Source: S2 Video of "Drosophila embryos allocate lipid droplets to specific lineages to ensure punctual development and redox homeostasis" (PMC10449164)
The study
The authors ask how lipid droplets (LDs, fat-storing organelles) are distributed between the peripheral cells and the central yolk cell of the early embryo, and whether this matters later. They compare wild type with mutants lacking LD proteins, including Jabba and the motor cofactor Klar.

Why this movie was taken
It is the Jabba-/- (strong loss-of-function) member of a set of three, with wild type and klar-/-. A living Stage 5 (cellularization) embryo was injected with BODIPY 493/503 to label LDs and SPY-tubulin to label microtubules. Colours are not stated for the video; magenta appears to be microtubules and orange-yellow LDs. Single confocal view of about 5 blastoderm nuclei: apical side and eggshell towards the top, basal side and presumptive yolk cell towards the bottom. One frame every 2 s, about 2 min in all, 61 frames. Scale bar probably 5 µm (value given for stills from this movie).

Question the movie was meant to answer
In an embryo without Jabba, where are the labelled LDs in this field, and do they move, and if so how, relative to the microtubules?

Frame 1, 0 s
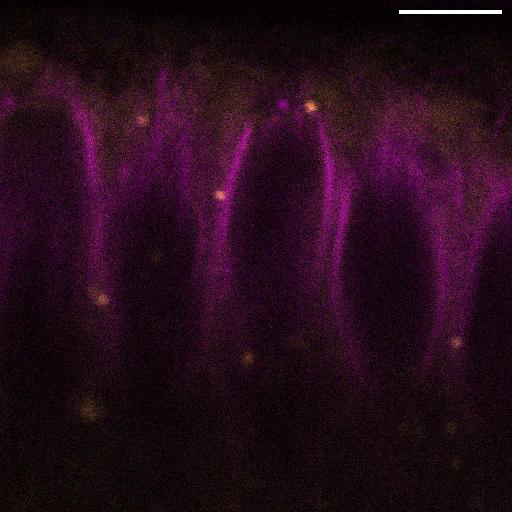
These peripheral nuclei share a syncytium that is being partitioned as membrane furrows grow inward between them. In Stage 5 embryos generally, apical centrosomes organise microtubules into inverted baskets around the nuclei, minus ends apical and plus ends basal. Kinesin-1 carries LDs basally and dynein carries them apically, so each droplet shuttles back and forth; Klar tunes this balance and so shifts the net distribution. Jabba is an abundant LD coat protein, best known for anchoring histones. Its loss could change how many droplets reach the periphery, whether they engage motors, or both.

Here the baskets look intact: SPY-tubulin runs as bundles down the flanks of elongated nuclei, which appear dark because they exclude tubulin. A compact tubulin spot above the central nucleus is probably a centrosome. The bundles fade basally, where fewer microtubules or poorer dye signal could be responsible. The furrows are unlabelled, so their depth cannot be read.

BODIPY reveals only a handful of distinct LDs in this optical section: two apical, others beside the baskets or farther basal, and several faint ones probably out of focus. At least one lies against a microtubule bundle, within reach of motors, but proximity does not prove attachment. One frame cannot show motion, and scarcity needs the wild-type comparison.

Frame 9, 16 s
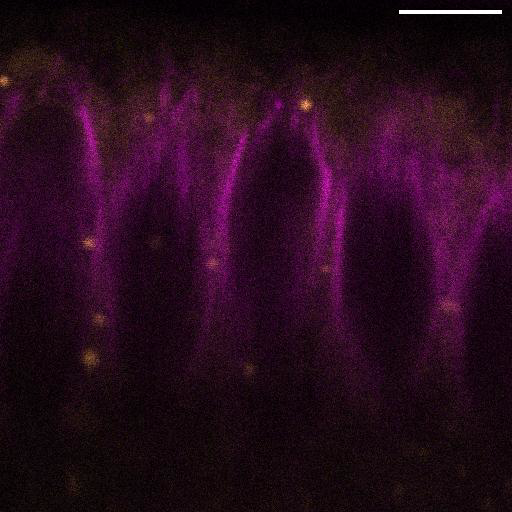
Jabba-lacking LDs still travel along the apical-basal microtubule axis, so losing this coat protein has not stopped transport. The droplet on the central nucleus's basket glides basally about 3.3 µm (if the bar is 5 µm), fast at first and then slower, a plus-end direction that fits kinesin-1. In the farthest pair of baskets, another droplet climbs apically over 2 µm before stalling, probably by dynein.

Between the first two nuclei, one droplet rises about 3 µm by 14 s and turns back basally by 16 s, while a close neighbour creeps the other way. The blurred basal signal below them splits: one droplet climbs about 2.4 µm while a fainter one sinks about 1.7 µm. Bulk cytoplasmic flow would tend to carry neighbours together, so individual motor-driven runs are more likely.

The apical droplet near the tubulin spot barely shifts, perhaps because it is unattached or held. Faint strands run from near that spot into the basket, which fits a centrosome without proving it. If LDs are scarce here, lost motility is not the obvious cause.

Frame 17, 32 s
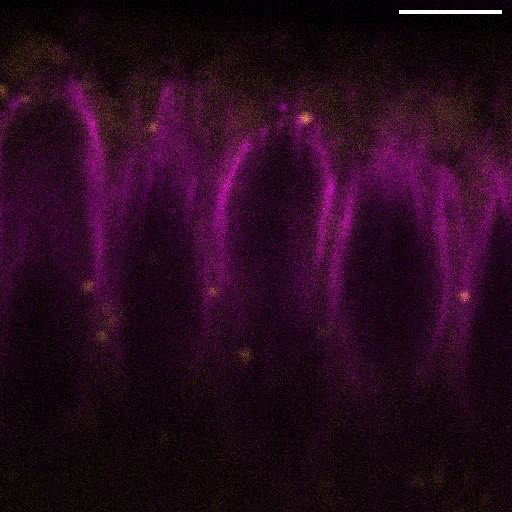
Individual Jabba-lacking LDs keep changing direction, as expected if plus- and minus-end motors take turns. On the flank of the central nucleus facing the second nucleus, the LD that had run basally reverses and climbs about 3 µm along the microtubules by 26 s, probably dynein-driven, reaching about 4 µm by 28 s before it fades. A second LD on this flank, visible below it from 24 s, descends about 1.6 µm by 32 s. Both are in view together, so these are two droplets running oppositely along one flank.

Between the first two nuclei, the upper LD first hesitates, then descends about 2 µm, while the lowest jumps apically to meet its neighbour by 22 s. By 28 s a blurred LD lies over 1 µm apical of a sharp one, and by 32 s it is drawing back, suggesting that they passed or touched rather than fused. Such opposite runs argue further against bulk flow.

The LD in the farthest inter-nuclear gap only wavers by about 1 µm. The apical LD creeps about 0.6 µm basally while the presumed centrosome stays nearly still, so it is not rigidly anchored. Loss of Jabba thus leaves motility in both directions, though normal speed or run length remains untested.

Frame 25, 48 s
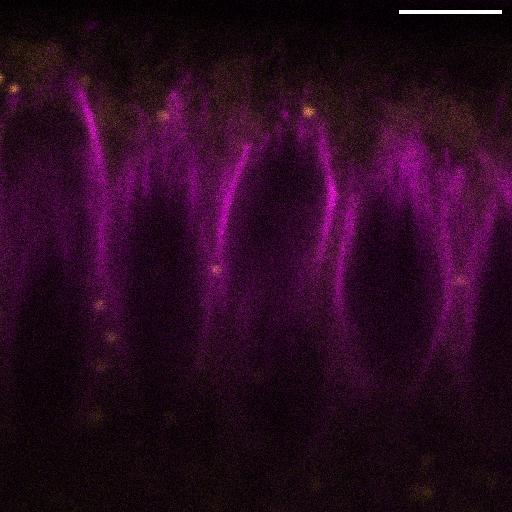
Kinesin-1 is probably driving a mostly basal phase, showing that Jabba-lacking LDs can still make directed plus-end runs. On the central nucleus's flank facing the second nucleus, one LD sharpens by 36 s near where the earlier climber faded, perhaps the same droplet after a reversal. It descends about 3 µm by 48 s, hugging the microtubule bundle, with a brief backward step near 42 s. The LD seen lower on this flank at 32 s creeps over 1 µm basally and fades by about 44 s, probably leaving focus.

Between the first two nuclei, the LDs that had met crowd together until 40 s, then separate. One stays near its position while another runs basally about 3 µm between 40 and 48 s, most of it in the first 4 s. A fainter LD appears between them at 46 s. This strengthens the view that the meeting LDs did not fuse. The upper LD meanwhile only creeps basally, so the droplets keep different speeds.

The LD in the farthest gap steps apically about 1 µm by 34 s. A blurred signal about 2 µm more apical at 36 s may be the same LD still climbing, so minus-end runs are not absent; the faint spot in this gap from 44 s may be its return or another LD. Near the apex, LDs shift less than 1 µm, mainly apically.

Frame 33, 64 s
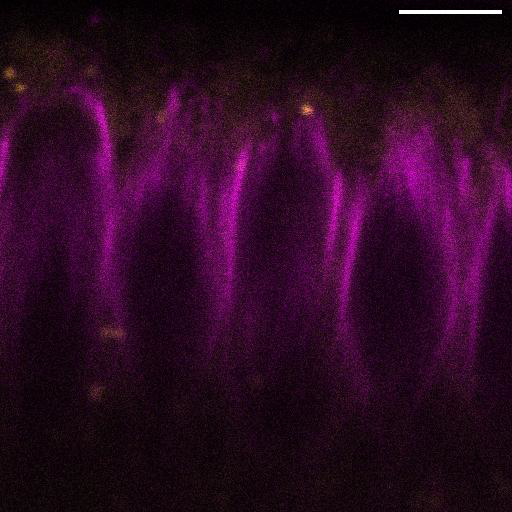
Plus-end transport, probably by kinesin-1, now dominates the clearest runs of Jabba-lacking LDs. In the farthest gap an LD leaves its place between the baskets and moves basally about 3.6 µm in 10 s beside the microtubules: a quick step of about 1.4 µm in the first 2 s, a slow stretch, then faster again, until it fades from view. Such uneven pace fits a motor-driven run broken by pauses. The LD on the central nucleus's flank descends another 1.6 µm by 52 s while dimming, then is lost, perhaps leaving focus.

Between the first two nuclei, the upper LD descends slowly until it lies level with its neighbour. The two are close but still form an elongated pair, so fusion is not shown. The lowest LD meanwhile ends about 1 µm more apical after going back and forth, so minus-end movement persists.

Above the central nucleus, the presumed centrosome shifts about 0.5 µm while the nearby LD barely moves, which weakens the idea that it is tethered there.

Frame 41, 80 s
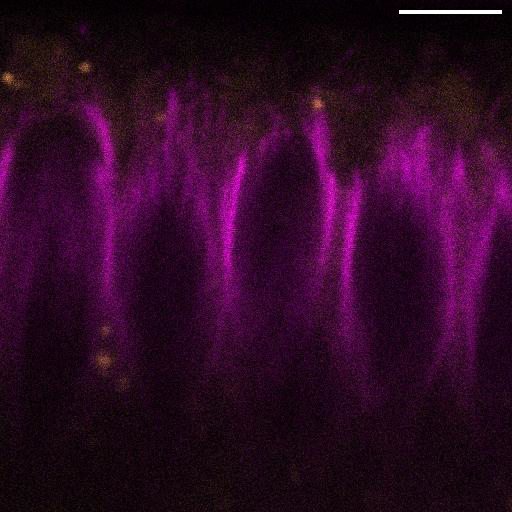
Jabba-lacking LDs pass one another in opposite directions, most clearly between the first two nuclei. From the close pair, the LD nearer the second nucleus breaks away and runs basally about 2.4 µm, including a step of roughly 1 µm between 70 and 72 s, which suits kinesin-1. The lowest LD meanwhile climbs about 1.5 µm, mostly by 70 s and probably on dynein. The two draw level at 74 s and then separate, while the third barely moves. The pair therefore had not fused. Passing side by side suggests separate tracks, although individual microtubules are not resolved.

Apically, the LD over the central nucleus drifts about 0.6 µm and sits at the tip of a microtubule bundle that shifts with it. It may be coupled to that bundle rather than to the presumed centrosome, which has dimmed. Above the first nucleus, two LDs close up but remain barely separable, and a faint one brightens, probably entering focus.

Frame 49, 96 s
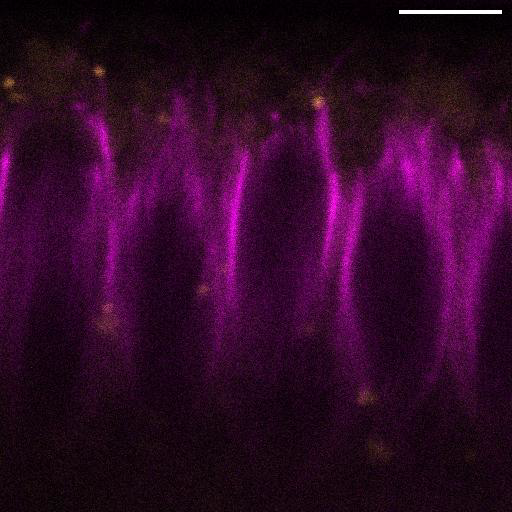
Minus-end transport, probably by dynein, now dominates, so the prevailing direction of these few Jabba-lacking LDs can shift as well as individual LDs reversing. Between the first two nuclei, the upper two LDs climb about 1 and 1.7 µm and nearly meet by 96 s, while the third runs basally about 1.5 µm and fades after 90 s. On the central nucleus's flank facing the second nucleus, a faint LD waits until 92 s, when a second is visible about 1.6 µm more apical. Both are in view together, so the upper one entered focus or came from elsewhere rather than being the lower one after a climb. On the facing side of the second nucleus, an LD climbs about 1 µm by 96 s. On the central nucleus's opposite flank another descends about 2 µm, so plus-end runs continue.

Below the baskets, LDs appear from 86 s. A blurred, elongated signal there at 94 s gives way to two LDs, one about 2 µm more apical, near the basal end of the microtubules. This may be a fast run, though entry into focus is possible.

The apical LD stays on its bundle tip, supporting coupling. The presumed centrosome reappears by 88 s, so its dimming was probably a focus change.

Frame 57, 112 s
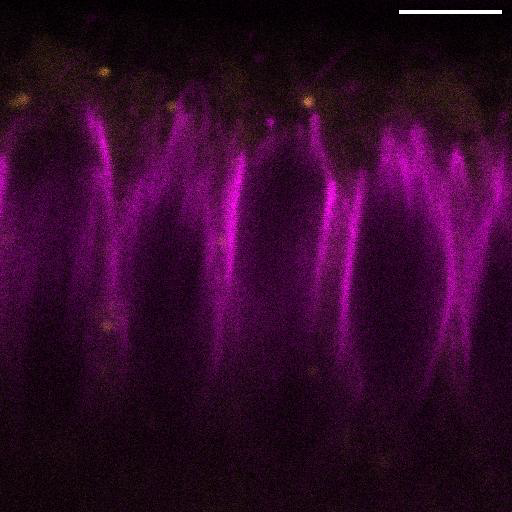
Opposed motors now pull Jabba-lacking LDs along the two flanks of one nucleus in opposite directions, so transport direction is set per droplet, not per cell. On the central nucleus's flank facing the second nucleus, an LD climbs about 1.8 µm beside its bundle, mostly between 98 and 102 s (probably dynein), stalls, then slips back about 0.5 µm by 112 s. On the opposite flank, an LD steps basally about 1.3 µm by 102 s, pauses, then moves on, about 2 µm in all, which suits kinesin-1. Another LD, on the outer flank of the first nucleus at the edge of the field, climbs about 3 µm between 102 and 110 s, so minus-end runs stay long.

At the basal end of the next basket, an LD climbs about 1 µm, reverses, and by 110 s has descended nearly 3 µm, blurring as it returns toward the deeper LD. That deeper LD hardly moves, perhaps because it is unattached. The pair between the first two nuclei only jostles before one fades.

Apically, LDs mostly shift less than 1 µm. The LD over the central nucleus briefly leaves its bundle tip at 102 s and ends slightly beyond it, so any coupling is loose.

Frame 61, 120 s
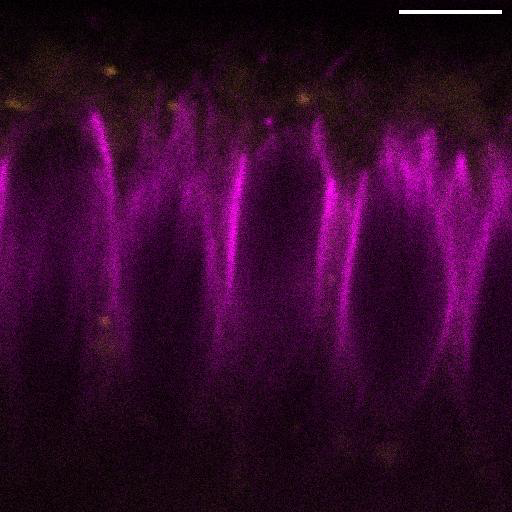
Kinesin-1 probably keeps driving one Jabba-lacking LD toward the yolk cell. On the central nucleus's flank facing away from the second nucleus, the LD that had paused resumes and descends about 2.7 µm in 8 s, fastest between 116 and 118 s, while dimming until it is barely visible. It ends beneath the nucleus, near where the labelled bundles fade, so usable microtubules may extend deeper than SPY-tubulin shows. On the opposite flank, the LD slips about 0.9 µm basally by 116 s, then fades.

The LD between the first two nuclei stays put, with a blurred neighbour below it. Apically, the gap between the LD and its bundle tip widens to just over 1 µm, as the LD moves slightly apically and the tip lies lower, arguing against stable coupling.

Over two minutes, the few LDs here pause, reverse and run both ways. Motility therefore does not require Jabba; if wild type has more LDs here, altered supply or net transport balance could explain it.

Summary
Each peripheral nucleus sits in an inverted microtubule basket, with minus ends probably apical near the centrosome and plus ends basal. Along these tracks kinesin-1 probably carries LDs toward the yolk cell and dynein carries them apically; motor identity is inferred from direction. In this Jabba-lacking embryo the baskets persist, and only about 6–13 distinct LDs occupy the section at any time.

By 16 s one LD had moved about 3.3 µm basally on the central nucleus's flank, while another had climbed in the farthest gap. The first then reversed and climbed about 4 µm by 28 s as a second LD descended below it. Basal runs were prominent from 32 to 64 s, including about 3.6 µm in 10 s. Two LDs passed in opposite directions at 74 s, and apical climbs became prominent by 96 s. At 112 s LDs had moved oppositely on the two flanks of one nucleus. A final basal run of about 2.7 µm ended near 120 s. With so few LDs, these shifts in prevailing direction may be chance rather than cell-wide switching.

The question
The movie answers this largely for this one section. Jabba-lacking LDs move: some lie over the nuclei, others beside the baskets, and only a few faint ones farther basal (0, 32, 64, 96 and 120 s). Those along the flanks run both ways parallel to the microtubules, pausing and reversing, while apical ones mostly shift less than 1 µm. The runs at 0–16 s, the two LDs on one flank at 24–28 s, the passing at 74 s and the opposed movement by 112 s are the best evidence. Attachment to single microtubules is not resolved.

The companion movies make the scarcity striking. Counted the same way, the wild-type field shows roughly 95–120 LDs and the klar field 40–75, most of them crowded below the nuclei, where this embryo has at most about three. In wild type LDs normally shift inward and gather around the central yolk at this stage [PMC3051913]; here that basal crowd is missing from the field, although the remaining LDs move. This points to fewer LDs being available rather than to lost motility, but it is one embryo and one plane per genotype, and total LD number and net flux are not measured.

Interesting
1. Apical LDs move less than flank LDs. They may be near the minus ends, where dynein runs stop, or lack motor engagement. Moderately sure, from few droplets. Test: fast volumetric tracking with a microtubule plus-end marker, with and without dynein inhibition.

2. LDs meet without evident fusion: the pair between the first two nuclei sits together at 64 s, then separates by 80 s. Other coat proteins may suffice to keep Jabba-lacking LDs apart. Fairly sure they separated; less sure they touched, since they may differ in depth. Test: higher-resolution volumes, measuring LD size over time, and removing a second coat protein.

3. SPY-tubulin signal rises steadily through the whole movie, by more than half, in the baskets, inside the nuclear shadows and, less strongly, basally; it stays flat in the wild-type movie and rises only slightly in klar. So general a rise fits dye still loading after injection better than microtubule growth in the baskets alone. The presumed centrosome above the central nucleus ends about 1 µm away; its basal part accompanies a basal shift of the baskets of roughly 0.4–1.4 µm, so it need not be moving on its own. Low confidence in any Jabba effect. Test: genetically encoded tubulin and a centrosome marker, imaged in volumes, in wild type and Jabba mutants.

